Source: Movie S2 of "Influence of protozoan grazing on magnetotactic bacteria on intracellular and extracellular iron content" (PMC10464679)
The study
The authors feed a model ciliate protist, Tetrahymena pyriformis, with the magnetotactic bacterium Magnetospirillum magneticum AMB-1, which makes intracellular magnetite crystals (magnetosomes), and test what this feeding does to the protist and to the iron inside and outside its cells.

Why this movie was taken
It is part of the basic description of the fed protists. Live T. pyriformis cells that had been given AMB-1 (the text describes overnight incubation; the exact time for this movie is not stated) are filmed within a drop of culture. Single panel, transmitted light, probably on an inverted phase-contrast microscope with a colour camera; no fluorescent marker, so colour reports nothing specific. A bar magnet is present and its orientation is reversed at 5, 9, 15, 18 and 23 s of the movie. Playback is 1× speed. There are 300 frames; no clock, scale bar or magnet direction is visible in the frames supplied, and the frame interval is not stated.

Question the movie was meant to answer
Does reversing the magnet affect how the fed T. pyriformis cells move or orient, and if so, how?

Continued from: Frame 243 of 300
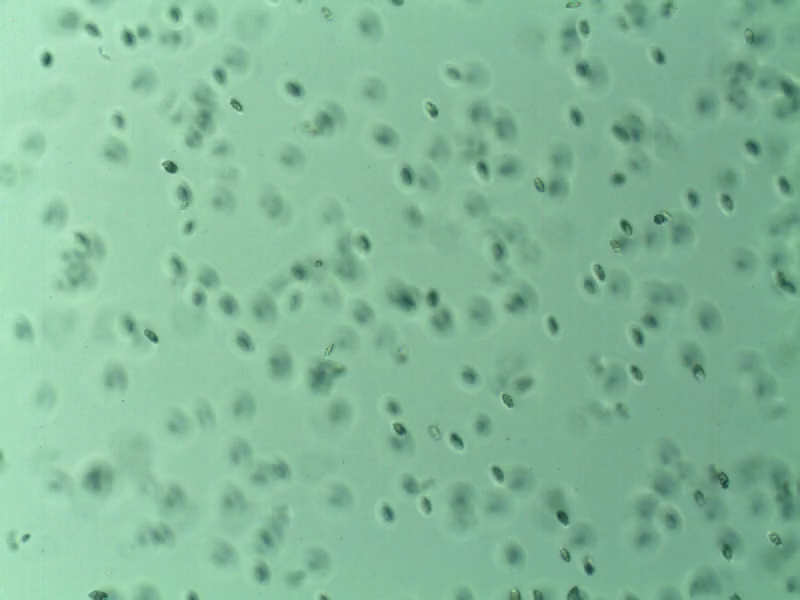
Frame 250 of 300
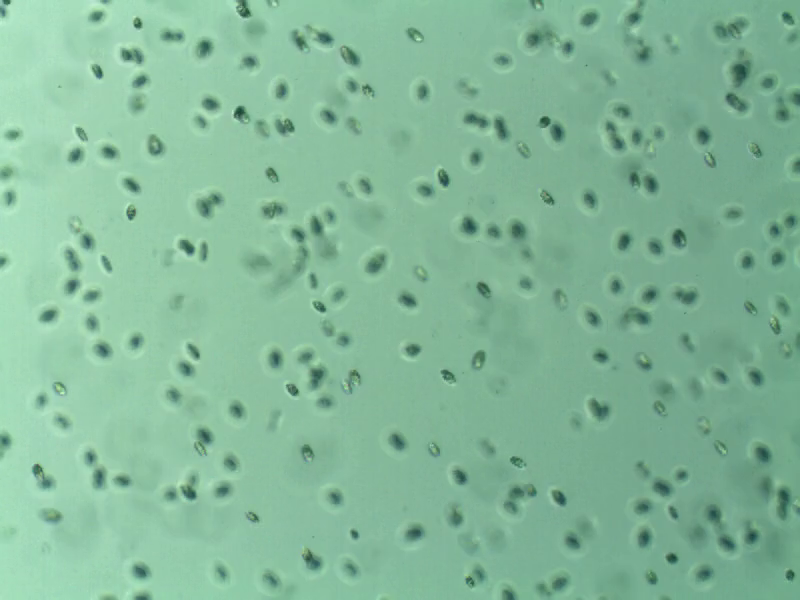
Most of the *Tetrahymena* here prove to occupy a fairly thin layer within the drop, and the view has now been focused into it. Between frames 245 and 248 nearly all cells blur together, then by 250 most become sharp at once, far too quickly for swimming to bring them there. The layer probably lies near a surface. In other work *T. pyriformis* gathers at both solid and air interfaces (PMC8622496), and at the air surface oxygen-seeking explained little of the trapping (PMC3794946), so the layer need not reflect magnetic attraction.

Swimming continues through the focus change. Three dark cells move the same way along the steep axis between frames 247 and 248 by less than a body length, while another hardly moves, which argues against bulk drift.

At frame 250 the shared tilt remains the commonest, but axes are more varied, with several dark cells flatter or leaning the opposite way. These are largely newly visible cells, so this is not evidence of a collective turn. It also weakens my frame 243 idea that better visibility makes alignment look tighter; loading or freedom to turn may differ with depth.

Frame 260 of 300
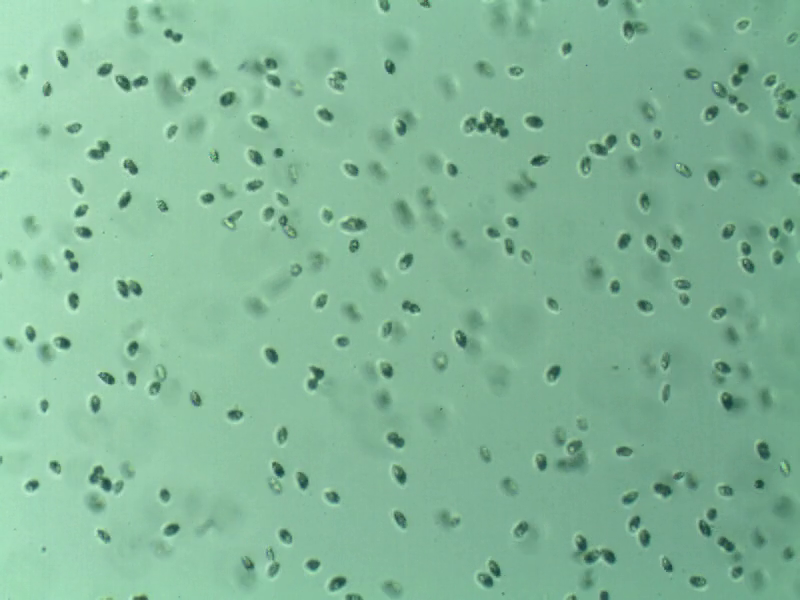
The *Tetrahymena* layer now in focus holds two behaviours: cells that swim along the shared axis, and cells that hardly move. From frame 252 to at least 258, four dark cells in the upper left advance the same way along the steep tilt, at about half a body length per frame, without turning back. That matches a steady torque on ingested magnetite with a moment that points the same way in each. Between them, other dark cells stay almost in place through frame 260, including one lying nearly flat, and a small cluster in the upper mid-field persists, so drift is not carrying the travellers.

The slow cells are probably held near a surface, where contact, settling or feeding can restrain ciliates; heavy loading or a weak pull toward the magnet are less supported. Their mixed axes help explain the varied tilts at frame 250, since a restrained cell may resist turning. Failure to align therefore need not mean little magnetite. One cell swims steadily across the common axis, so some free swimmers also escape it. No collective turn appears.

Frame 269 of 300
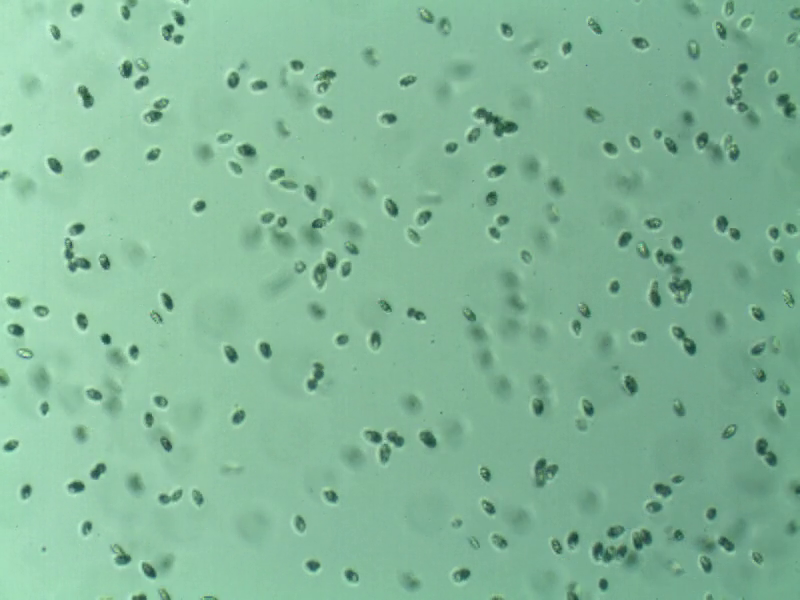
The fed *Tetrahymena* keep their headings, with no collective turn, while some swimmers run into the restrained cells. In the left of the field, one dark cell travels up the shared steep axis from frame 260 to 269 at about three-quarters of a body length per frame, and two others follow similar paths later. This supports a steady torque on ingested magnetite, although a persistent swimmer needs no torque over so short a run.

A companion starts beside the first cell but veers flatter, slows to less than half its pace and ends against a nearly stationary pair. Contact or a nearby surface could therefore override alignment, supporting the frame 260 explanation for mixed axes, but whether it adheres is unclear.

Small groups also look denser in the lower right and right mid-field. Their separate locations suggest chance encounters or crowding at a surface, rather than a pull toward one magnet pole; overlap between depths may contribute. Another dark cell swims steadily across the common axis, so response remains uneven even among free swimmers.

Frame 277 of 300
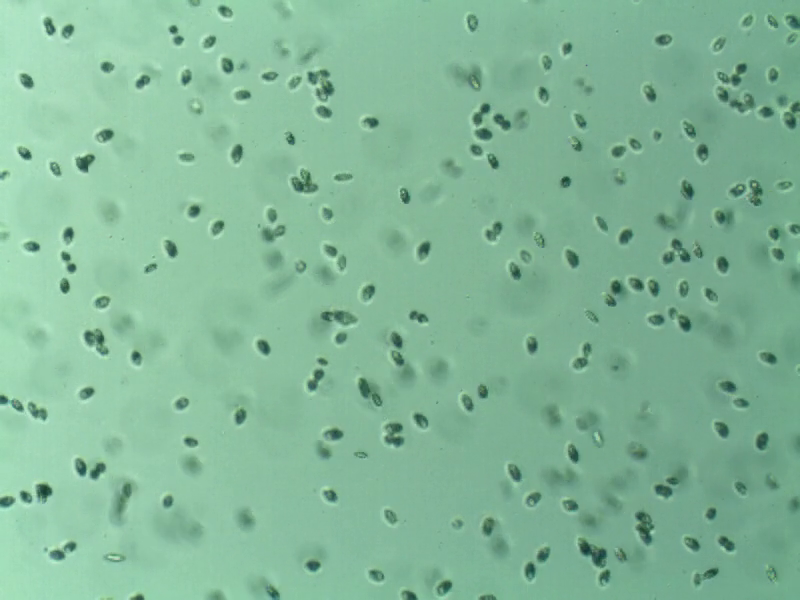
The fed *Tetrahymena* hold their common heading without a collective turn, and their crowding looks like a series of brief encounters. In the left of the field, the dark swimmer followed since frame 260 keeps going up the steep axis at its earlier pace until, at frame 277, it runs into a dark cell that has hardly moved. Another dark cell below it follows a nearly parallel path. The dense groups in the upper mid-field and lower right loosen and rearrange by frame 277 while clumps form elsewhere. That fits chance contacts at a surface better than strong adhesion or magnetic attraction between cells.

One slow dark cell pivots almost in place, passing through flat to a nearly upright tilt across the common axis, while nearby swimmers keep their headings. A swinging magnet would turn neighbours too, so this is probably uneven ciliary drive or surface contact overriding a weak torque. A nearby cell stays still yet lies on the steep axis, so restraint alone does not predict misalignment.

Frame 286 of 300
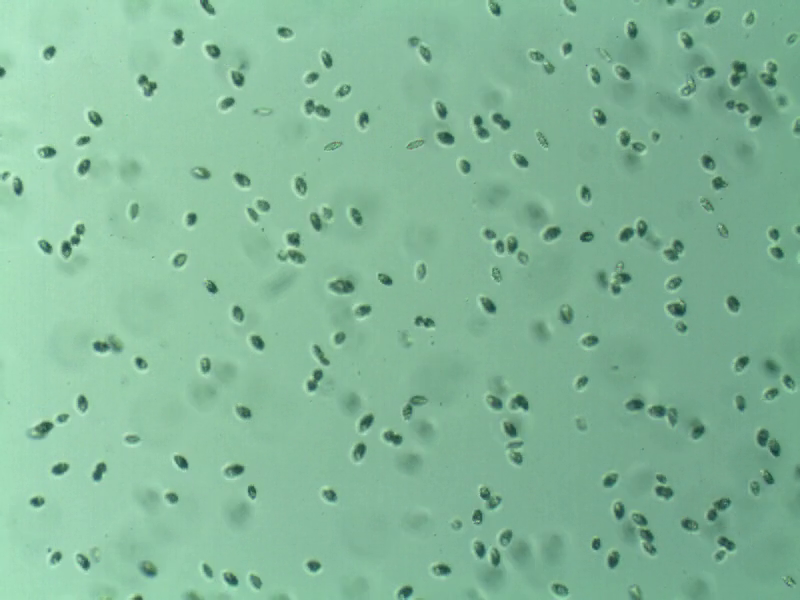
The fed *Tetrahymena* keep travelling along the shared steep axis without a collective turn, while another crowd forms and comes apart. About half of the followed free swimmers head the majority way and few the opposite way. In mid-field one dark cell covers nearly a body length per frame on this heading, while in the right mid-field another advances at only about a third of that and ends beside a nearly still group; a neighbour creeps the opposite way, so drift is not responsible. In mid-field, several swimmers on this heading converge on near-stationary cells, pack tightly by frames 280-281 and have largely separated by 283-286. This supports brief collisions over adhesion or magnetic attraction: slow cells are obstacles, and shared headings probably funnel others into them. Contact may last longer for some cells.

The palest, most slender cells give a mixed answer. At frame 286, three in the upper field lie flat or lean the opposite way, but others farther across share the steep tilt. Across this layer since about frame 252, dark free swimmers join the majority heading more often than pale ones, roughly 70% against 40%. Paleness is thus a weak guide to magnetic loading rather than a useless one; individual exceptions run both ways.

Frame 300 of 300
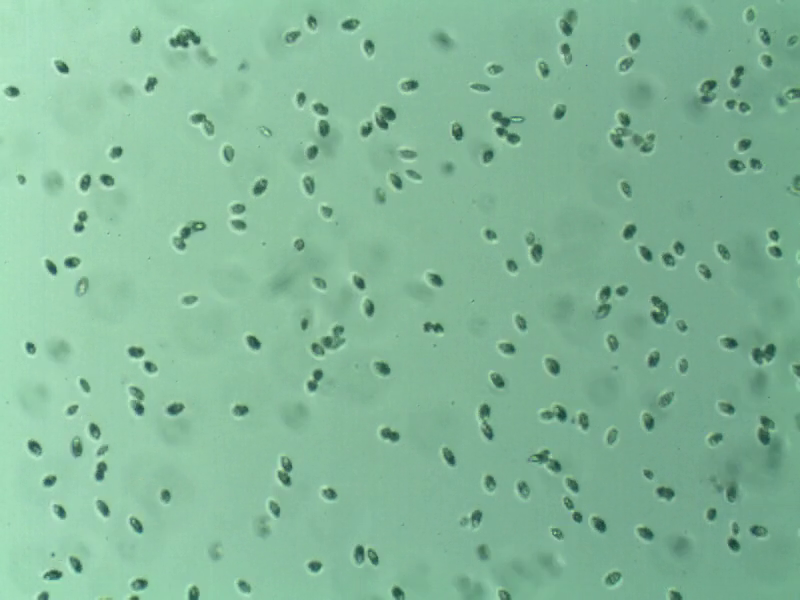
The fed *Tetrahymena* finish without another collective turn: free swimmers largely keep the steep common axis and the majority heading, about 60% one way and 15% the other, while slow, apparently restrained cells turn on their own. On the left, one slow dark cell pivots from across the axis through upright onto it, moving about a body length, while others rotate the opposite way and several close by hardly change. Pivots in both senses rule out a swinging magnet or drift as the cause. Cilia pushing unevenly against a nearby surface probably turn them, strongly enough to override a weak magnetic torque. Small groups still form and loosen, and cells stay spread across the field, without sustained attraction.

Overall, the fed cells reversed their shared heading five times, on a schedule that fits the five magnet reversals at about 9 frames per second. This strongly suggests that ingested magnetite gives many hosts a permanent moment and transmits torque to the cell body. Without visible magnet direction or unfed cells, magnetite as the cause remains inferred.

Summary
*Tetrahymena* swims by beating its cilia and takes up AMB-1 into food vacuoles. If ingested magnetite keeps a net moment coupled to the cell, a field can steer the host while cilia supply thrust. In steady periods most free swimmers shared a steep body axis and about 60% of followed steps ran one way along it, against about 25% the other way. Five times, near frames 42, 78, 134, 162 and 208, the population turned together through about 180° in roughly eight to ten frames, always in the same rotational sense, and then swam back the opposite way. The spacing fits reversals at 5, 9, 15, 18 and 23 s to within about one frame at 9.2 frames per second (rate inferred). That rate also suits the swimming pace, about one body length per frame. A whole-view displacement at frames 79-86 hides the end of the second turn, which had already begun. From about frame 214 to 300 no further turn occurred. Refocusing by frame 250 revealed a thin layer mixing aligned swimmers with many slow cells whose axes were random and some of which pivoted independently. Cells never gathered lastingly.

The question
Yes, as far as one movie can show. Each magnet reversal is matched by a collective U-turn that reverses the swimming direction of most fed cells without stopping them. Cells arc forward through the turn, best seen at frames 36-48 and also at 129-140 and 206-212. A population whose heading, not just its axis, changes at every reversal points to a permanent moment that usually has the same polarity relative to the cell's front. The response is partial: some cells did not turn, some swam against the majority, and slow cells near the probable surface ignored the cue. Attraction is not seen here, although in the companion movie fed cells pack against the drop edge beside a magnet and disperse after its removal, which steered swimming could also produce. The magnet is unseen and no unfed cells are shown, so magnetite as the source remains an inference. Transient magnetotaxis from grazed magnetotactic bacteria held in food vacuoles has been reported for other protists (PMC13103400).

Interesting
1. A minority swam against the majority, and at the first reversal at least three such cells also made U-turns. Their net moments probably point toward the rear, while most point toward the front. Moderate confidence; others may be weakly magnetic cells that never turned. Why one polarity prevails is unknown: feeding or packing could set it, or swimming along the field could sort the two types to opposite sides of the drop. Tracking cells through several reversals at both sides, then locating magnetite by electron microscopy, would test this.

2. Slow cells in the layer had random axes and some pivoted, in both senses (frames 269-300), while free neighbours kept their headings. Surface contact or uneven ciliary drag probably overrides a weak torque. The behaviour is clear, its cause moderately likely. Test by comparing cells near and far from surfaces, with varied field strength and immobilised cilia.

3. Darker cells followed the common heading more often than pale ones in most periods, roughly three quarters against half, with exceptions both ways. Fuller vacuoles probably carry more magnetite, but whether crystal moments add up or cancel should also matter, and digestion could change this. Moderate confidence, since focus affects darkness. Test by measuring turning rate against per-cell iron during a chase after feeding, with non-magnetic AMB-1 mutants as control prey.

